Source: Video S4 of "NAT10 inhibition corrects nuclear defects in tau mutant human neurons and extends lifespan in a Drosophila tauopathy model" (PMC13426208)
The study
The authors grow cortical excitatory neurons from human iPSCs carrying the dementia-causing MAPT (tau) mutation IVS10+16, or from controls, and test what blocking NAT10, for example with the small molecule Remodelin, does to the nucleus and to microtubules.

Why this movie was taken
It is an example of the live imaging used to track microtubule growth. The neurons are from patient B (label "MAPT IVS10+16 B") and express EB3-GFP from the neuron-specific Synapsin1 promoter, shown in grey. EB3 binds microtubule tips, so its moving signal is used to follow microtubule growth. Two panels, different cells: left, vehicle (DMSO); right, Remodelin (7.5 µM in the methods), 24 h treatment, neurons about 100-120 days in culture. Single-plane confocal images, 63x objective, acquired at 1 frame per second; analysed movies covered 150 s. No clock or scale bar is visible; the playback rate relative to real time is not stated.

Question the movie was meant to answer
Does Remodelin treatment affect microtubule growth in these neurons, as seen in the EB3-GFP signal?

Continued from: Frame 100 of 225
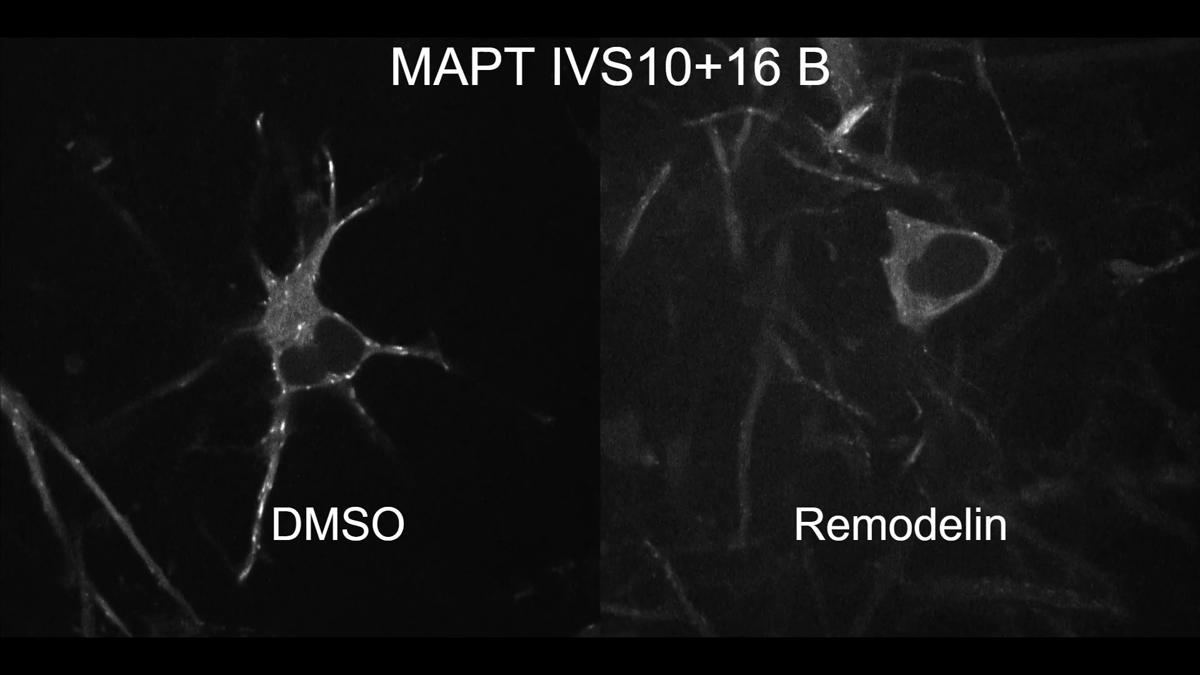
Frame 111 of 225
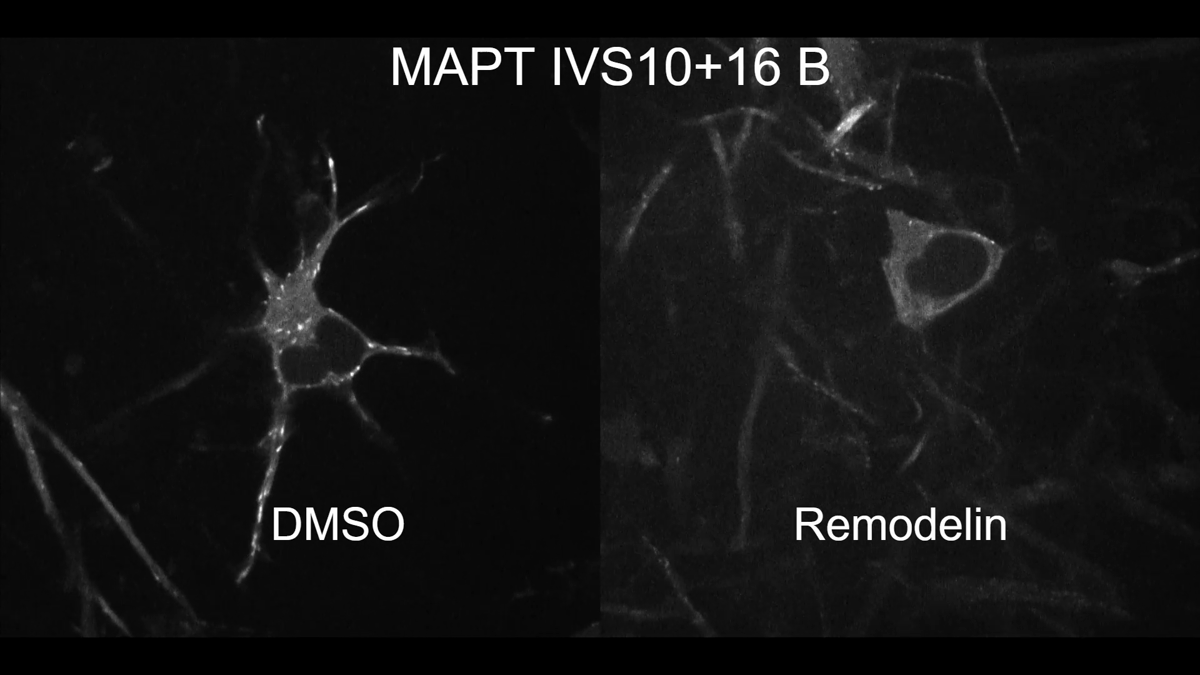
The vehicle-treated neuron surrounds its perinuclear core with more growing microtubule ends. EB3 puncta multiply beside the core, on the side away from the nucleus's larger lobe. Some can be followed moving away from it: one toward the near nuclear rim and another, first seen a short way from the core, toward the faint process. The core stays bright throughout. This fits a lasting organising site, probably the centrosome, from which growth repeatedly starts, though some ends may start nearby in the cytoplasm. More short streaks also line the cytoplasm toward the large process and its corner, and the inward comet on the upper nuclear rim approaches the main cytoplasm.

The indentation remains, and the opposite wedge has puncta at its base, but no comet is seen pushing either. The distal punctum brightens again and now stays in place, so the pull-back of that tip has stopped.

The Remodelin-treated neuron keeps weak edge puncta and an unchanged nucleus. The punctum in its pointed corner moves on slowly, roughly half as fast as a typical vehicle comet.

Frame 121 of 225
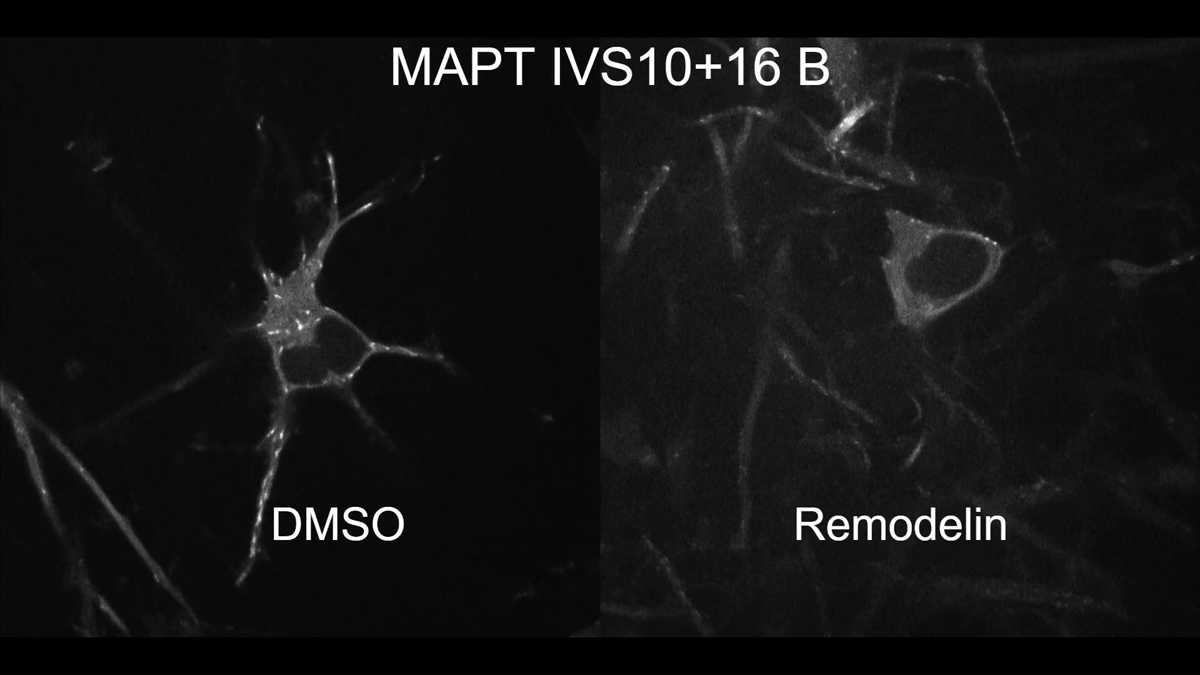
The vehicle-treated neuron spreads its growing microtubule ends from around the perinuclear core toward the cell edge. EB3 puncta now form a loose row along the cytoplasm bordering the nucleus, ending in short streaks at the base of the faint process on the far side. At least one member of the row can be followed moving outward, and another reaches the near nuclear rim, so the row is a stream of advancing ends rather than spots starting in place. This could supply that process with new tracks. The core stays bright and fixed, so outgrowth does not deplete it. Other short streaks advance deeper in the cytoplasm toward the corner, and a comet moves along an outer branch of the large process.

On the opposite nuclear rim, a bright punctum lingers beside the wedge and then weakens, while the nuclear outline barely changes, again giving no sign of a push.

The Remodelin-treated neuron keeps diffuse EB3 and a few puncta. One still creeps slowly toward its cell edge.

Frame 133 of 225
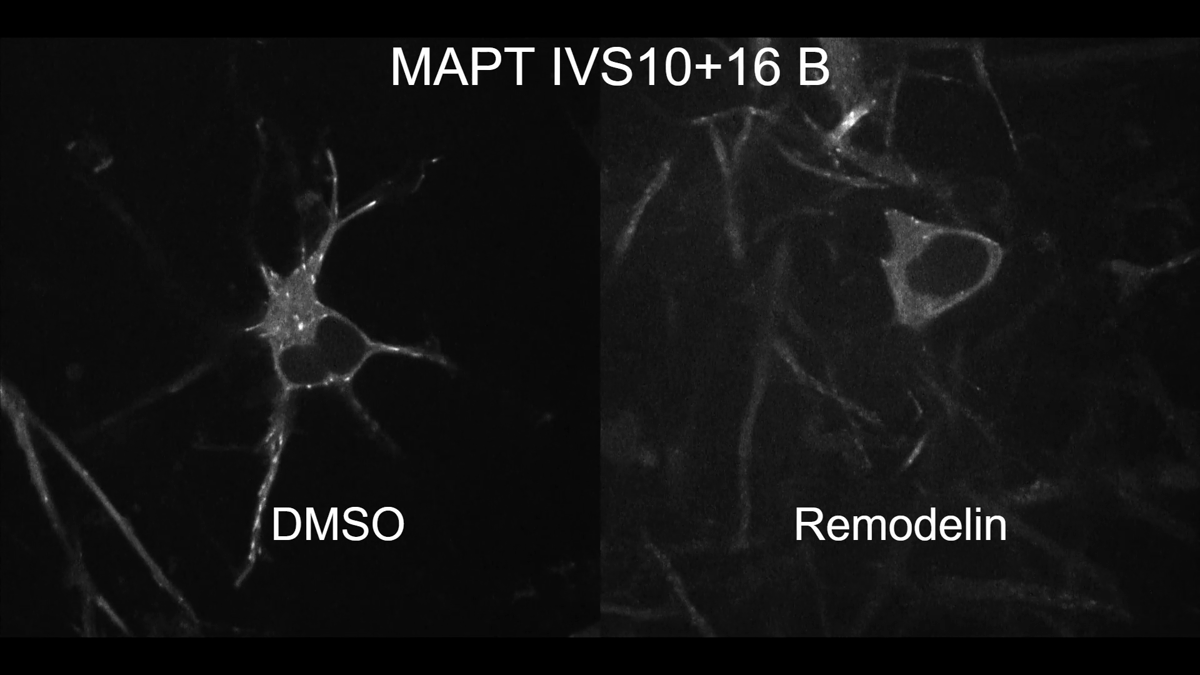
The vehicle-treated neuron carries its growing microtubule ends out to the cell edge, while the row linking them to the perinuclear core thins. The comet followed in that row reaches the base of the faint process. Beside it a second comet moves into the process, making a small fork that reaches past the cell body. Few puncta remain between them and the core, which stays bright, because the ends have moved on and fewer follow. At the same time another end leaves the immediate side of the core and advances toward the upper nuclear rim, so growth turns to a new direction as the old one empties. A bright streak also moves farther out in one branch of the large process.

The wedge on the opposite nuclear rim flattens while puncta remain along that rim, and the indentation facing the core persists. Rim growth and wedge shape therefore do not change together, although a focus shift could flatten the wedge too.

In the Remodelin-treated neuron, the corner punctum slows near the cell edge, most others dim, and the nucleus keeps its outline.

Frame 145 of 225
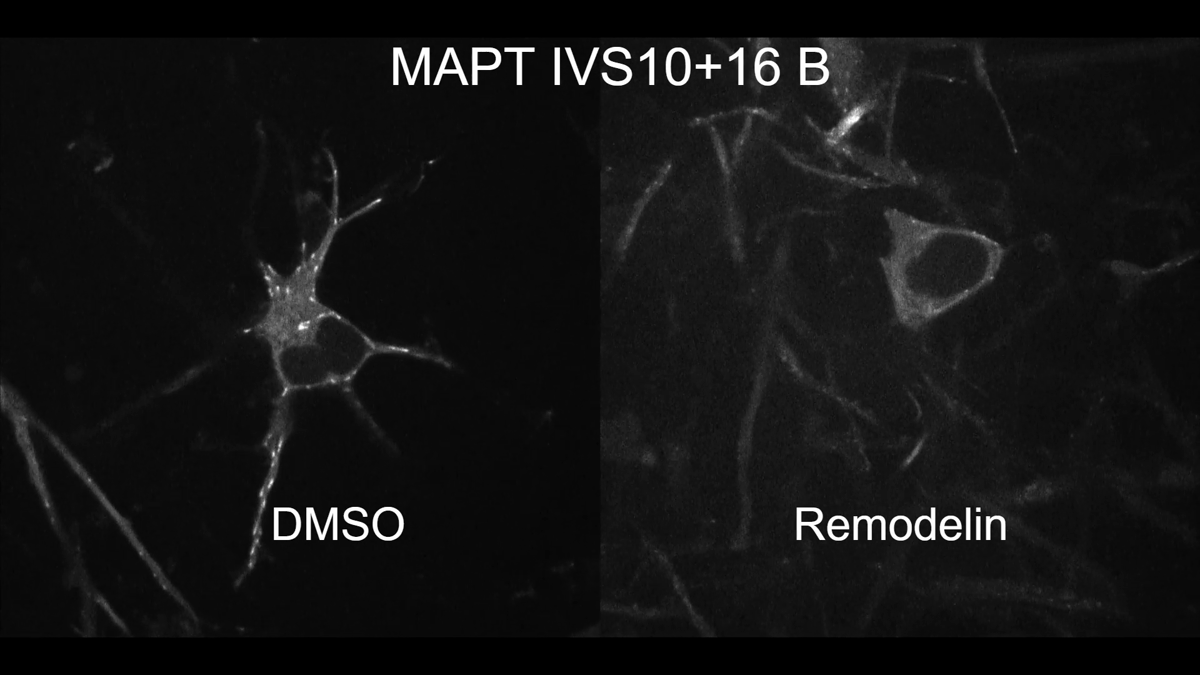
The vehicle-treated neuron shifts its visible microtubule growth toward the large process, while growth at the opposite edge of the cytoplasm tapers off. EB3 puncta and short streaks multiply in the cytoplasm leading into that process and its neighbouring spike. Not all of them grow outward: one comet along the cell edge below the process moves inward, toward the core. In the faint process, the fork is reduced to one streak that advances and then slows, as expected if an end stalls in the narrow process.

The perinuclear core condenses to one compact spot, then brightens and lengthens, and the end that left its side is now followed onto the upper nuclear rim. That continuous path from beside the core strengthens the case for an organising site there. The indentation beside the core persists through this change, slightly deeper by the end but not beyond its earlier range, so nothing shows a push. Beads in the long neurite keep moving outward.

The Remodelin-treated neuron keeps diffuse EB3 and the same nuclear outline. A small punctum starts to move along its lower rim, so a growth run can be followed there too, and it is slow.

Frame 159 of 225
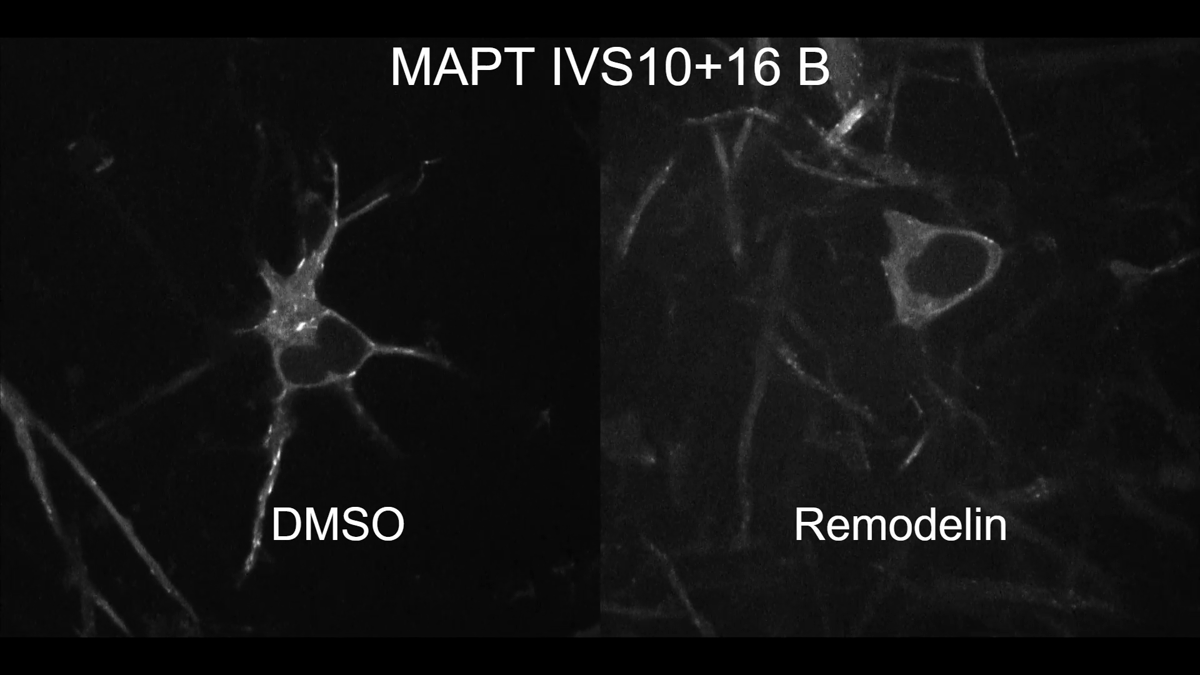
The vehicle-treated neuron keeps sending microtubule ends from its core along the upper nuclear rim. The first end continues down the rim, and a second leaves the core's side and follows the same path, so growth starts there repeatedly rather than once. In fly neurons, sequential comets from one site are taken as a sign of nucleation (PMC7394546), though regrowth of a shrunken microtubule would look alike. The core keeps its place and brightness.

A streak at the base of the spike beside the large process brightens and lengthens in line with it but is not yet seen entering. Where the large process forks, one comet starts to move inward, toward the cell body. In the faint process, the remaining streak fades away, which fits an end stalling or leaving focus.

On the far nuclear rim, a punctum shifts slightly, then brightens and stays put, as a paused end would. The wedge beside it becomes a little more evident again, but the punctum is not seen moving into it.

The Remodelin-treated neuron keeps an unchanged nucleus, and the punctum on its lower rim moves on slowly.

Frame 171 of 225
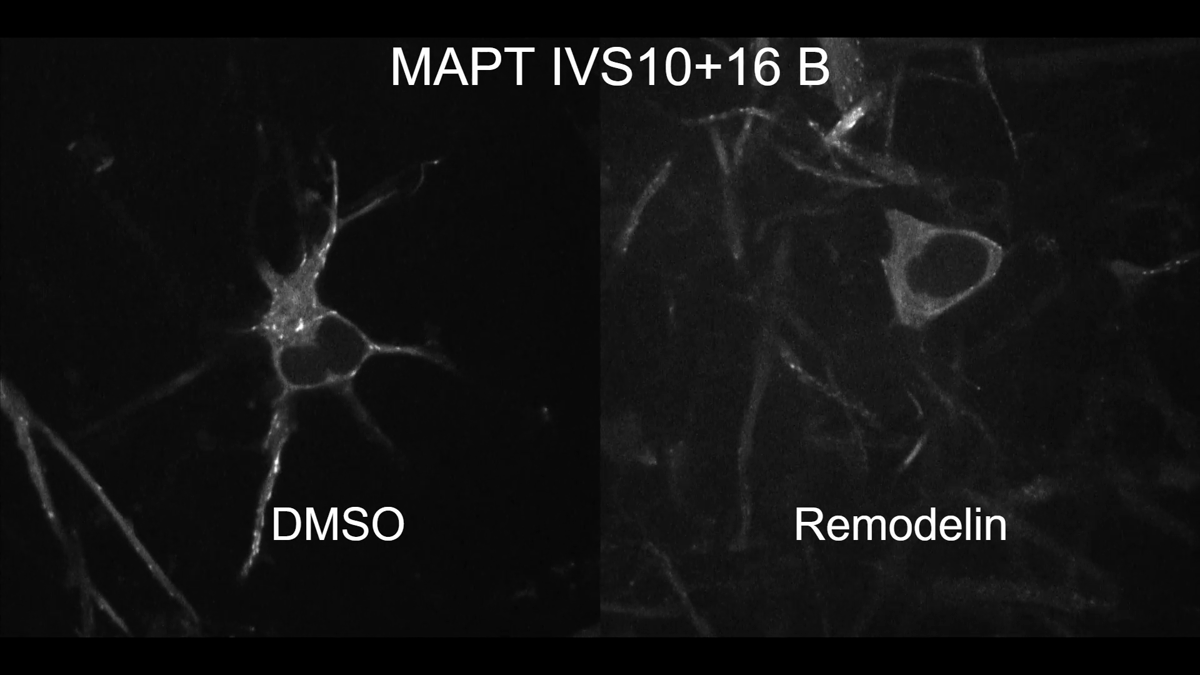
The vehicle-treated neuron restarts microtubule growth toward the edge that had fallen quiet, so that lull was a pause rather than an end to growth there. EB3 puncta gather between the perinuclear core and the base of the faint process, forming a loose row by mid-interval that persists to the end. The core stays in place and stays bright as the row forms. A second wave of ends from an organising site would look like this, but the puncta are too close together to follow each back to the core, so local starts remain possible. On the upper nuclear rim the path from the core is clearer: the second end follows the first along it.

The streak at the base of the spike begins to move into it, while a comet inside the large process travels the other way, toward the cell body. Growth in both directions is usual in dendrites, so this process may be one. On the far nuclear rim, the bright punctum holds its position, then dims, more like a stalled end than a travelling comet. The indentation and wedge change little meanwhile.

The Remodelin-treated cell body keeps diffuse EB3 and the same nuclear outline. The punctum on its lower rim still creeps along.

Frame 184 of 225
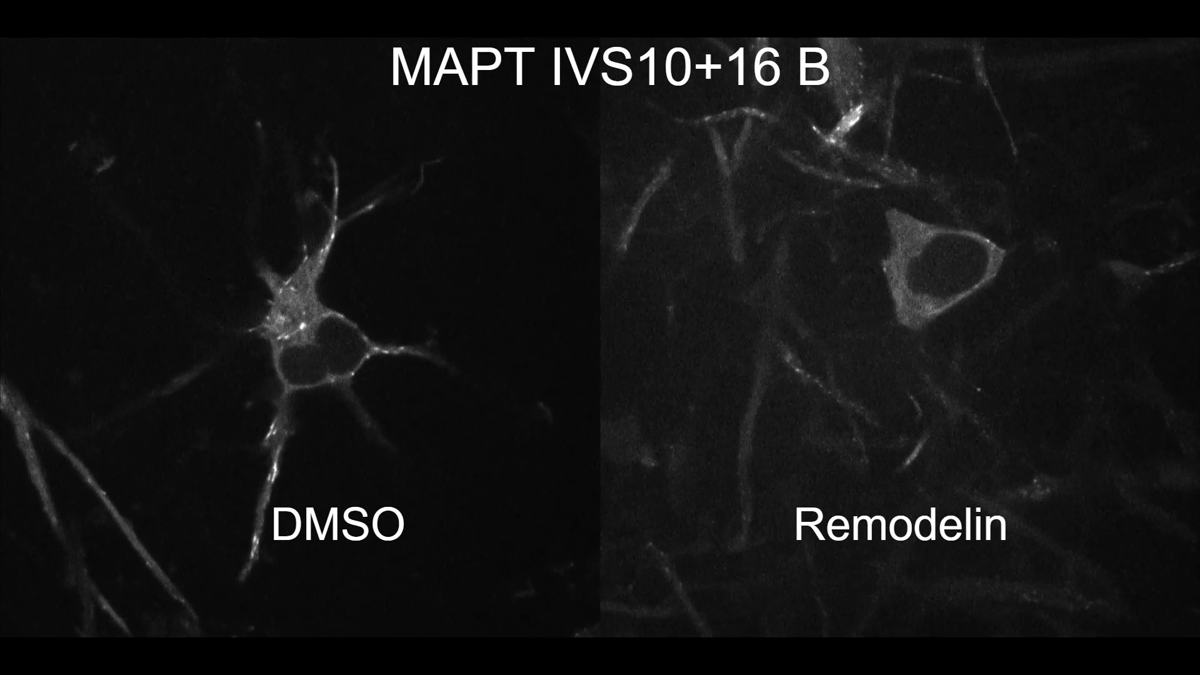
The vehicle-treated neuron's second wave of microtubule growth fans out instead of staying in one row. EB3 puncta between the perinuclear core and the faint process first gather into a brighter cluster, then break up into small, weaker streaks spread toward the nearby cell edge, some at its short spikes. Ends radiating from an organising site would disperse like this, although local starts and loss of focus could contribute. The core keeps its place throughout.

Growth also continues in the long neurite, where short streaks near its base become brighter, lie along its axis and move outward, extending its tracks. In the large process, the inward comet keeps going against this general outward flow. EB3 brightens where the nuclear rim meets the side process. The indentation persists, slightly shallower, as the nearby growth disperses.

The Remodelin-treated cell body stays mostly diffuse with an unchanged nucleus; its lower-rim punctum advances at about half the pace of a vehicle comet.

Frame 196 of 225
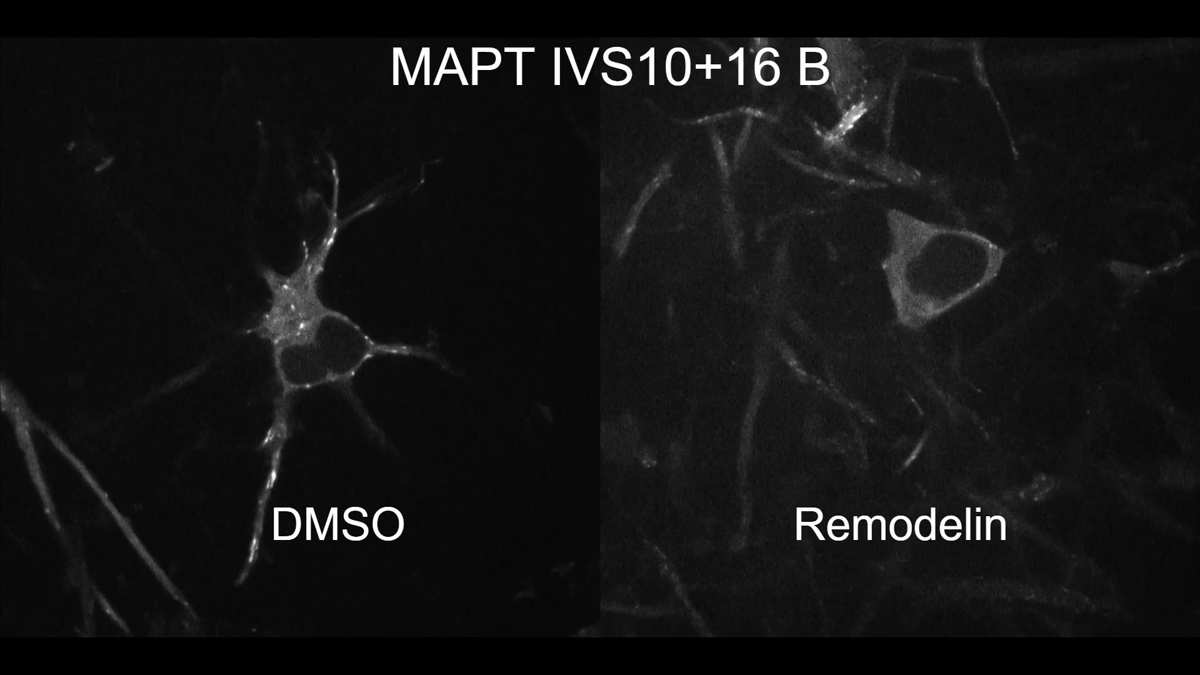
The vehicle-treated neuron lets its second wave of growth run down at the cell edge and reorients visible growth toward the large process. The EB3 streaks bordering the nucleus thin first. A single comet then appears deeper in the cytoplasm, a short way from the core, and advances toward the corner beside the large process, while the neighbouring spike gains brighter streaks. Growing ends leaving an organising site in changing directions would give this sequence, although this one is first seen clear of the core. The core dims slightly yet holds its place, again unlike a travelling comet.

The upper of the paired streaks at the base of the long neurite moves outward as its lower partner comes almost to rest, and the brightest bead farther along advances as well, so growth there is steady. In the large process, outward comets now overlap the inward one. Puncta also become clearer in its outer branch. The nuclear wedge sharpens slightly with a punctum at its base, but no push is seen.

The Remodelin-treated cell body is unchanged apart from slow movement of its lower-rim punctum. Below it, a neurite's curved EB3 streak keeps its length while its brightness varies along it.

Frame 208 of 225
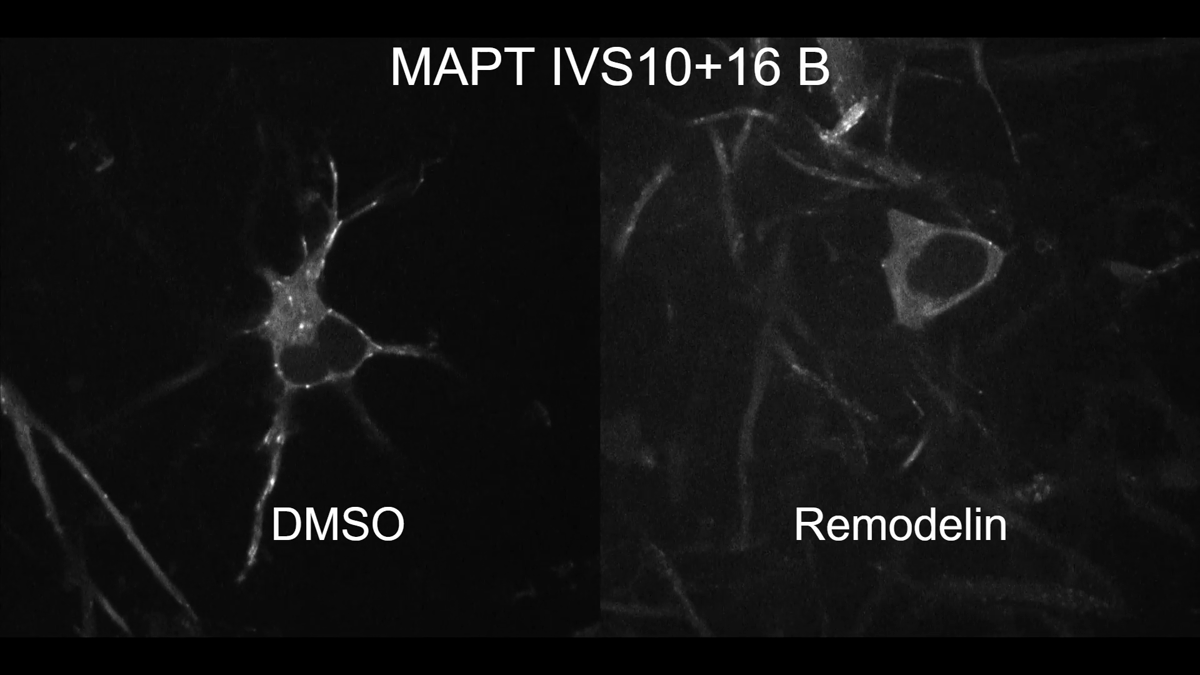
The vehicle-treated neuron shows two kinds of EB3 signal at once: growing ends that travel, and spots that hold their place. The deep cytoplasmic comet moves on toward the corner beside the large process, and the brightest bead in the long neurite also advances away from the cell body, at about half a nuclear length per minute. A small punctum leaves the perinuclear core toward the near nuclear rim, while the core itself stays put.

By contrast, the outermost of the paired streaks at the base of the long neurite comes to rest where a short side branch leaves it, and shrinks to a compact spot, as expected for an end that has reached a barrier. Two puncta on the nuclear rim near that neurite also hold still once they appear, one without any measurable movement. These are probably stalled ends or EB3 held on bundled microtubules, so counting spots would overstate active growth. The nuclear indentation persists beside this turnover and is now shallower than at the start.

The Remodelin-treated cell body stays diffuse with weak edge puncta. Its lower-rim punctum has slowed, and the curved streak in the neurite below keeps its length.

